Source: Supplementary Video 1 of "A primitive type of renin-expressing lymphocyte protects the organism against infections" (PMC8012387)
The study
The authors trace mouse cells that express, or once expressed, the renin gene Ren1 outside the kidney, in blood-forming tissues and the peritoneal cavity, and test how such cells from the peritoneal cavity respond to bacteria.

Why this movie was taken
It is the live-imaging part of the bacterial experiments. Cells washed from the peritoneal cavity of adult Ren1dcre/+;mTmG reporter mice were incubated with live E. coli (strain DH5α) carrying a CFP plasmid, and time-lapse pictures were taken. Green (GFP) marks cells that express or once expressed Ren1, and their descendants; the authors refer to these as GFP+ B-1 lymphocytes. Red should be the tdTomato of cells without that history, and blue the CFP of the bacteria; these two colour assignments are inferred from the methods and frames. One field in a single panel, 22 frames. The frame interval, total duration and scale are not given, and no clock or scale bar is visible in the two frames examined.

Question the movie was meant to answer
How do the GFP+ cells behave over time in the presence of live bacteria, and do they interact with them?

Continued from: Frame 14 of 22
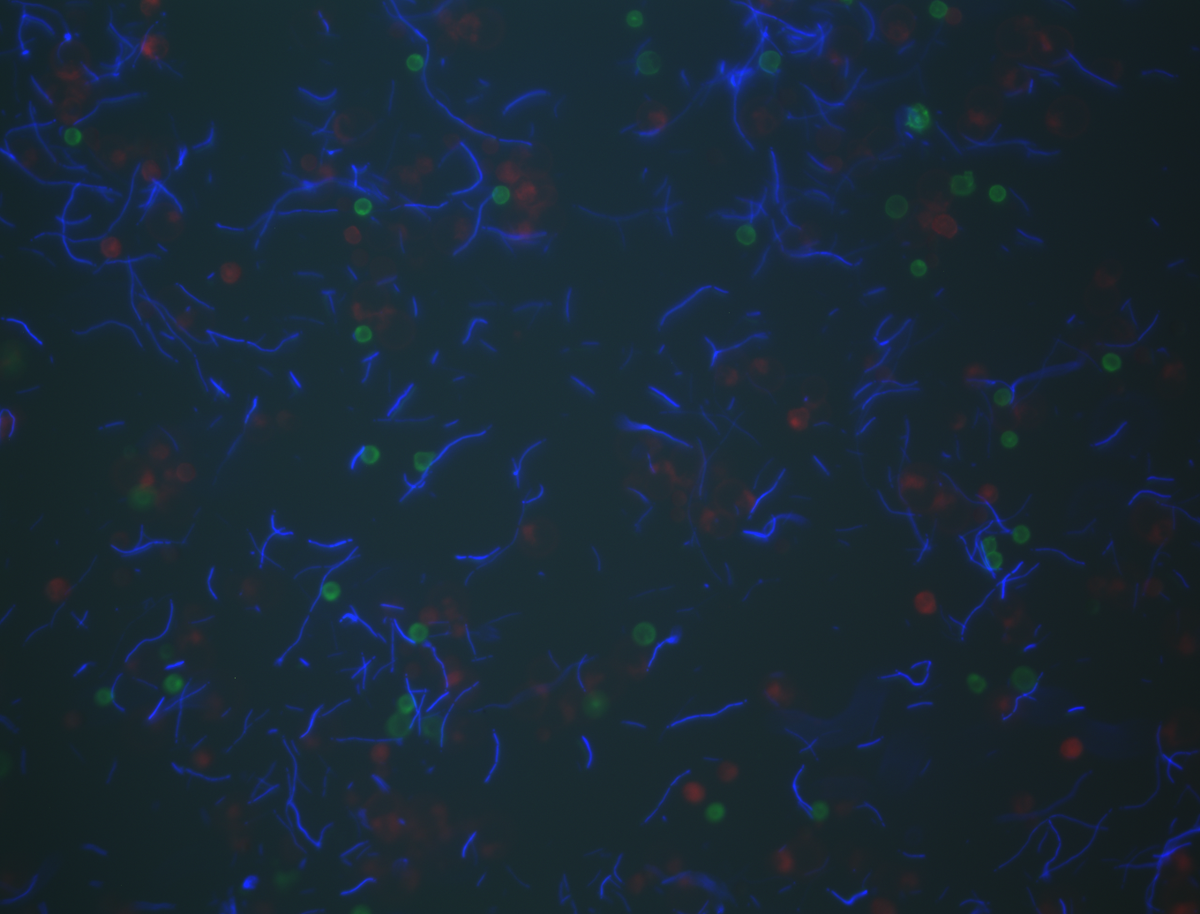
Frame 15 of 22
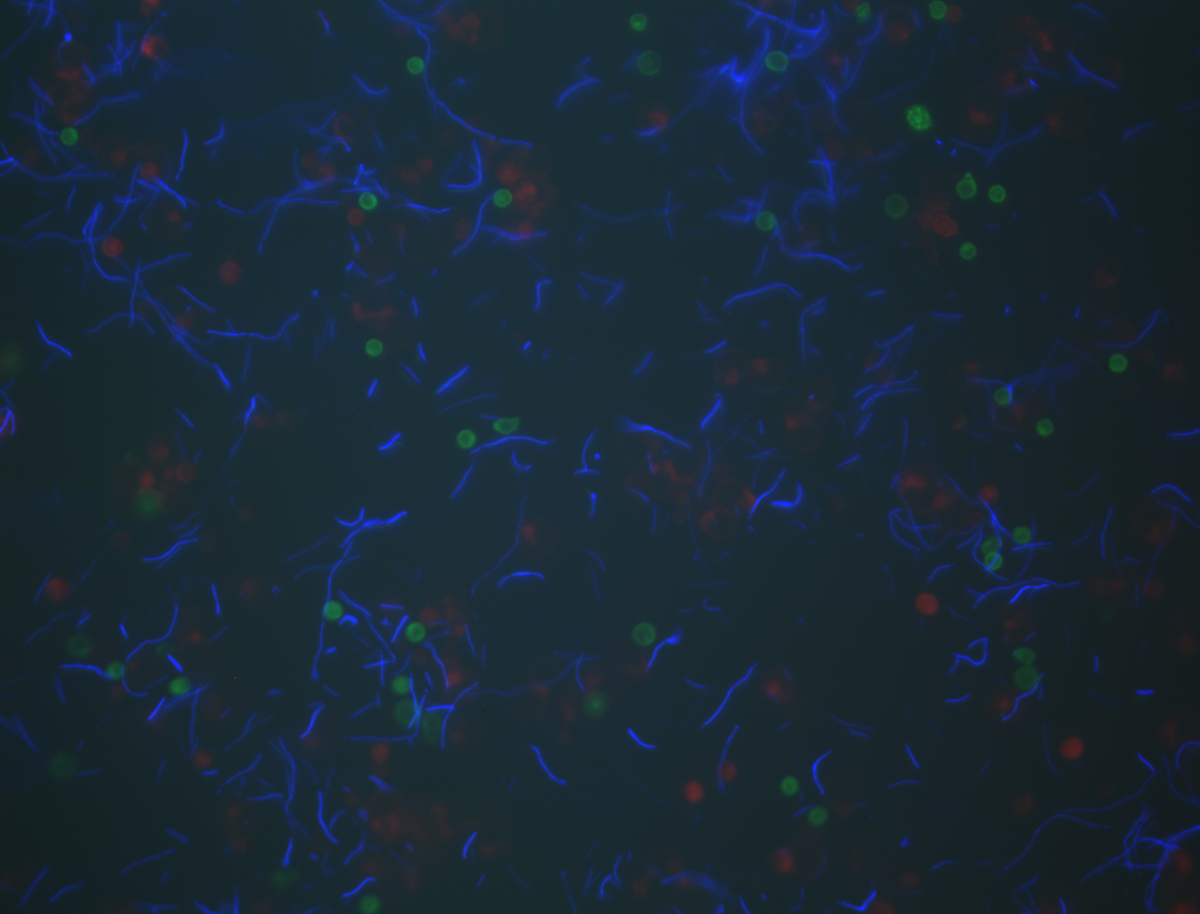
The lobed GFP+ cell and its long filament now come apart, which weakens the case for a tether. Both ride the common flow, but the cell travels farther while the filament turns, leaving a gap between them. The cell nevertheless becomes more drawn out and tapered once clear of the filament, so its shape probably reflects its own cortical remodelling rather than deformation by contact, as I suggested earlier.

Its former GFP+ neighbour, which had paused in the previous step, is swept along a similar path and leaves behind the short bacterium that lay on its rim. That contact was therefore also weak. Another carried GFP+ cell drifts up against a larger, paler one that holds still in this step.

A firmer association shows itself lower in the field. The GFP+ cell that has lain on a long filament since frame 7 is drawn nearly a diameter sideways to the general drift as that filament swings upright, and stays in contact with it. Moving with the filament, instead of with the fluid, favours real adhesion over two objects merely fixed to the dish.

The large jagged cell loses its CFP haze, favouring out-of-focus bacteria over uptake. The cell with small bumps rounds up but keeps one distinct knob, consistent with a bleb. No GFP+ cell clearly contains CFP+ bacteria.

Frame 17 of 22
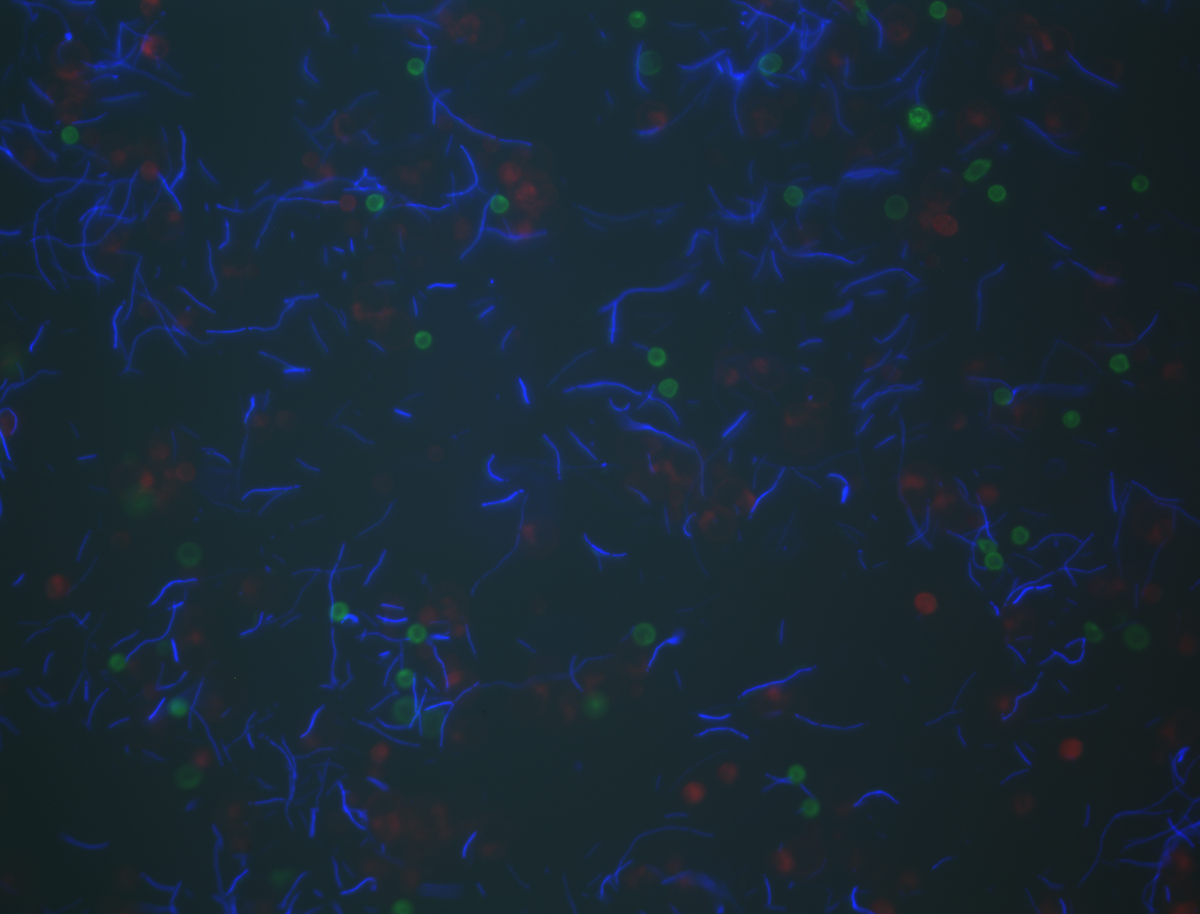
The two GFP+ cells near the long filament collide while riding the common flow, and they outrun it. They touch against the filament, then separate again as it slows beside settled bacteria. The tapered cell becomes oval and then round, so its extension was reversible, consistent with cortical relaxation, though a change of viewing angle could contribute.

The nearly stationary cell with a knob instead lengthens over both steps into a spindle while its neighbour stays put. No bacterium is evident as its target. It is also broader and about a third dimmer than before the knob appeared, whereas the neighbour is unchanged, so failing cortical control with swelling is as likely as active polarization. Nearby, another GFP+ cell drifts away at increasing speed. A cell in the open gap barely moves at first, then shifts about two diameters, as if a weak attachment had released.

The GFP+ cell lower in the field stays on its long filament, which now hardly moves. Another shows persistent CFP overlap beside a short bacterium; overlying bacteria could produce it, so uptake remains unproven. Two more tdTomato+ cells, both long settled and bright, collapse into ballooned remnants.

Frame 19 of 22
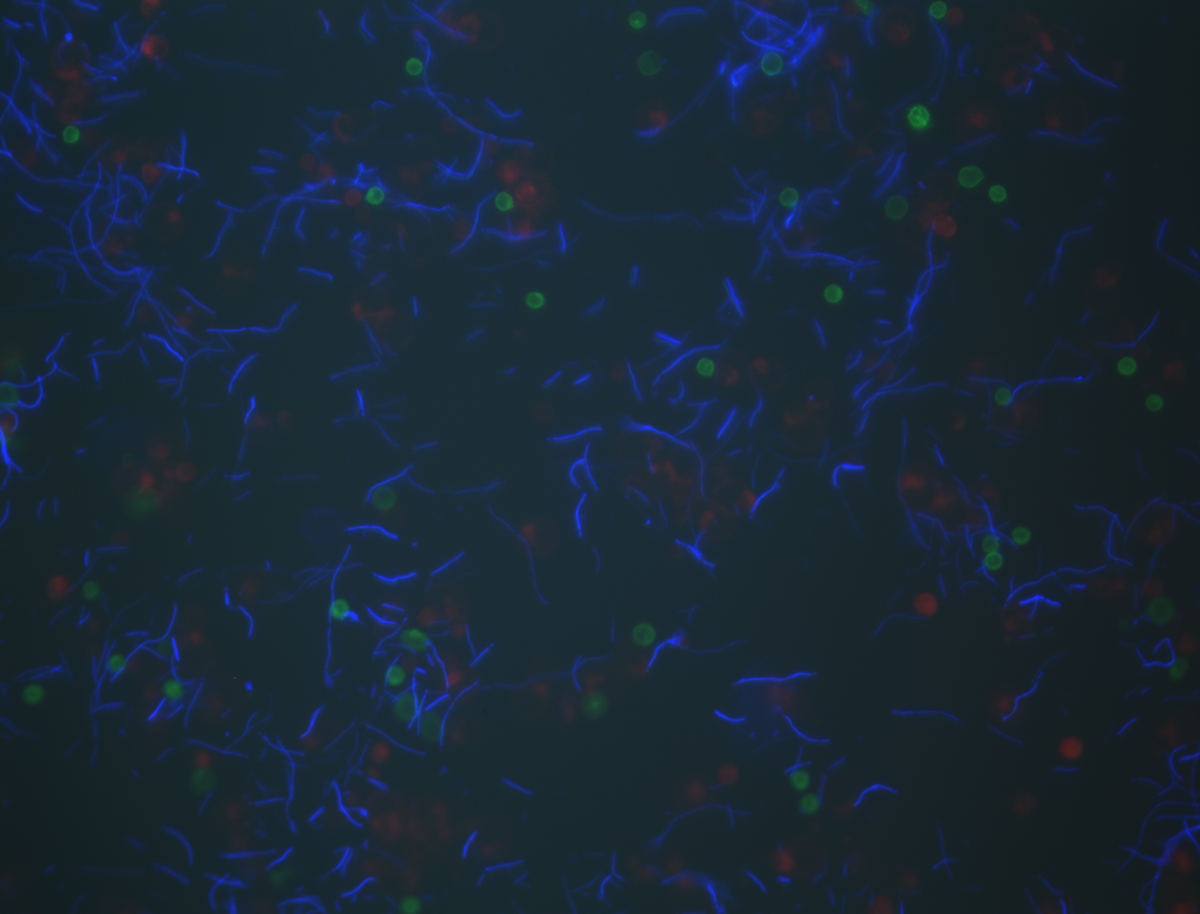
The spindle-shaped GFP+ cell rounds up almost in place over two steps, so its elongation was transient and never became directed crawling. It does not return to its original form: it is now about a quarter wider and a third dimmer than when it was compact, while its GFP+ neighbour in the same field keeps its size and brightness. A focus shift would have affected both, so the cell has probably swollen or flattened after losing cortical tension, ending like the large, pale GFP+ cells nearby.

Flow still separates weak contacts. The pair that collided at the long filament splits: one cell probably keeps travelling across the gap, while the other moves a short way, then nearly stops among filaments near tdTomato+ cells, suggesting a local brake by adhesion or obstruction. Two other GFP+ cells cover more ground in the second step than the first, including one freed earlier in the open gap, as expected when cells lose contact with the dish. A dim one reaches a bent filament only in the last step.

The lower GFP+ cell stays on its long filament, but the other cell's CFP overlap weakens as it shifts beside a bacterium, arguing against uptake. Three more tdTomato+ cells collapse early in the interval.

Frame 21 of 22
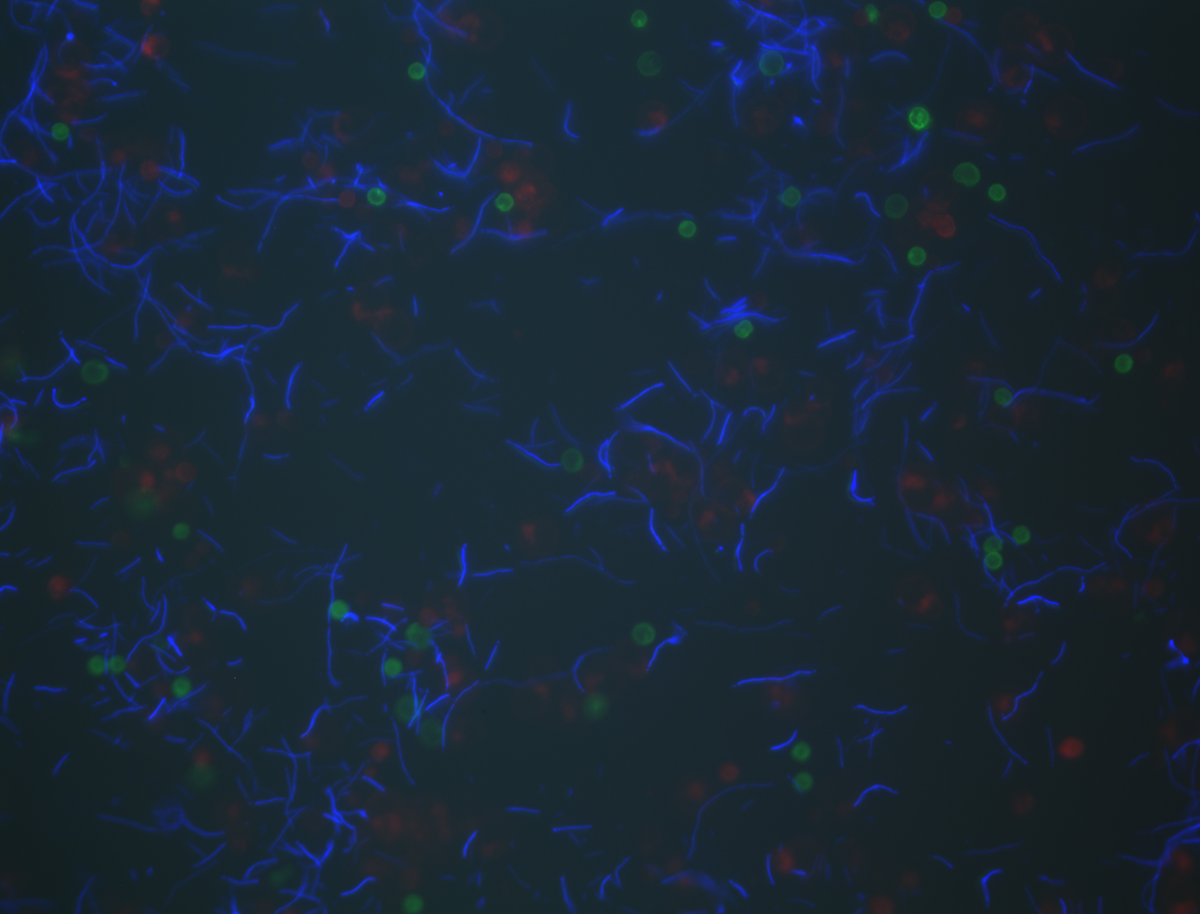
Fluid flow still carries loose GFP+ cells, while contact and drag probably decide how far each one goes. The freed cell in the open gap makes two nearly equal, almost straight steps past bacteria, as expected of passive carriage. Others slow without any clear target: a dim cell flanked by drifting filaments covers less ground in the second step, as does a cell farther across the gap.

The cell that nearly stopped among filaments beside tdTomato+ cells now creeps on. It becomes oval as a filament crosses it, then rounds up below a tighter bacterial bundle. Brief deformation by contact is plausible, but tilting or the cell's own cortical remodelling could look similar. CFP lies mainly against its edge, which does not show uptake.

A drifting GFP+ cell comes to rest against a settled one, while another pair separates slightly, so lymphocyte contacts remain variable. The lower cell keeps its place on the long filament, consistent with stable attachment. One of the last bright, isolated tdTomato+ cells collapses in the first step, and one of its membrane balloons grows in the second, so the remnant keeps swelling after the sudden change.

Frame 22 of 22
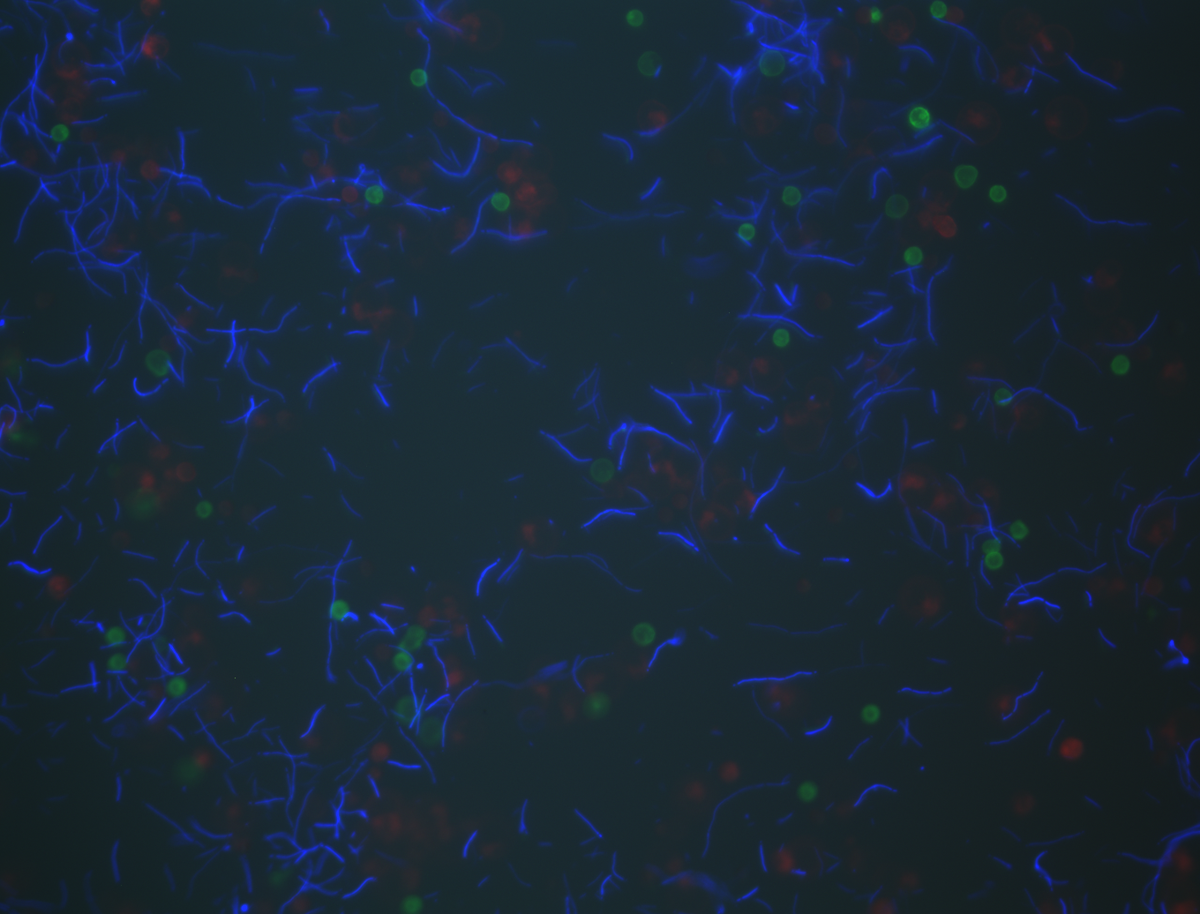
Flow carries the loose GFP+ cells to the end, and bacterial contact neither recruits them nor reliably holds them. The freed cell in the open gap travels about three more diameters on a slightly flatter path, ending among filaments with a short bacterium at its edge, an encounter that drift alone can explain. The cell under the tight bundle moves on and stays round while the bundle opens into separate filaments, so neither was firmly holding the other. A dim GFP+ cell and a nearby filament shift together with their spacing kept, as in passive co-drift.

A lower GFP+ pair splits, one partner probably swept several diameters away while the other barely moves, again showing weak lymphocyte adhesion. The lower cell on its long filament stays put, as does the cell at a filament beside the upper tdTomato+ cluster; these are the durable associations here.

By now the visible CFP+ bacterial length has about doubled since the start, through growth, settling or both, and roughly a fifth as many bright compact tdTomato+ cells remain. Overall, the movie shows contact, mostly brief, beside widespread damage to tdTomato+ cells. It does not establish chemotaxis or engulfment, and internalization would need optical sections.

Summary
Peritoneal GFP+ lymphocytes, a lineage marked permanently by past or present Ren1 expression, share a dish with tdTomato+ cells and CFP+ E. coli. With no time scale, speeds are unknown. Three things happen together. First, loosely held GFP+ cells travel, and about 85% of their large steps point within one broad sector; tdTomato+ cells and filaments shift the same way, fitting passive carriage by fluid better than pursuit. Contacts form and break: a three-cell row gathers by frame 10 and disperses by frame 12, and a cell co-drifting with a filament in frame 14 separates from it in frame 15. Second, tdTomato+ cells fail one after another. Each goes in one or two steps from a bright compact body to a dim remnant with thin-walled membrane balloons; bright compact ones fall from about 89 to 19, fastest before frame 10. Third, several settled GFP+ cells pass through an angular or knobbed stage and end larger and paler; one starts in frame 12, is a spindle by frame 17 and a broad disc by frame 19. Meanwhile visible bacterial length about doubles, more of it stays in place between frames, and denser tangles form.

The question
The movie answers it partly. GFP+ cells do meet live bacteria and touch, or closely neighbour, them. Most encounters are brief (frames 7, 14, 15 and 22), but two persist from frame 7 to 22: a cell at a filament beside a tdTomato+ cluster, and a lower cell on a long filament. The lower cell moves with its filament when it swings (frames 13 to 15), which favours adhesion. The authors report pseudopod-like extensions. Pointed projections are seen, and one spiky cell does lie among filaments (frames 2 to 6), but others form where no bacterium is visible (frames 12 to 17). Directed migration is not shown, because travellers pass bacteria without turning (frames 10 and 21). Uptake is not shown either: suggestive CFP overlap disappears or weakens in frames 11, 15 and 19. Proving binding or engulfment would need optical sections and controls without bacteria.

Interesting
1. The tdTomato+ cells balloon and dim, but no GFP+ cell clearly does; two only blur and widen in one step (frames 7 and 9). In other work, such balloons mark loss of membrane integrity in pyroptosis and necroptosis (PMC6294780). Collapsing cells had no more CFP beside them than intact ones, so direct bacterial contact is not the obvious trigger; soluble bacterial products, culture stress or light damage remain. I am sure of the collapse, unsure of the cause. A viability dye, a bacteria-free dish and a low-light control would test it.

2. Some compact GFP+ cells become angular, then about a quarter wider and a third or more dimmer, while a neighbour stays unchanged, so focus and bleaching do not explain it. What looks like polarization may be early loss of cortical control. Z-stacks with a viability dye and an actin reporter would separate these.

3. One GFP+ doublet stays touching throughout while other pairs split. It could be recent sister cells, strong adhesion or two anchored neighbours. Lineage imaging, adhesion-blocking antibodies and controlled flow could separate these.

4. Some E. coli are unusually long from frame 1, so this is not simply a response developing during filming. Chaining or blocked division is possible. DH5α is known to be recA-deficient, so a classical RecA-dependent SOS response is unlikely. Membrane and DNA staining, with bacteria cultured with and without lymphocytes, would test it.

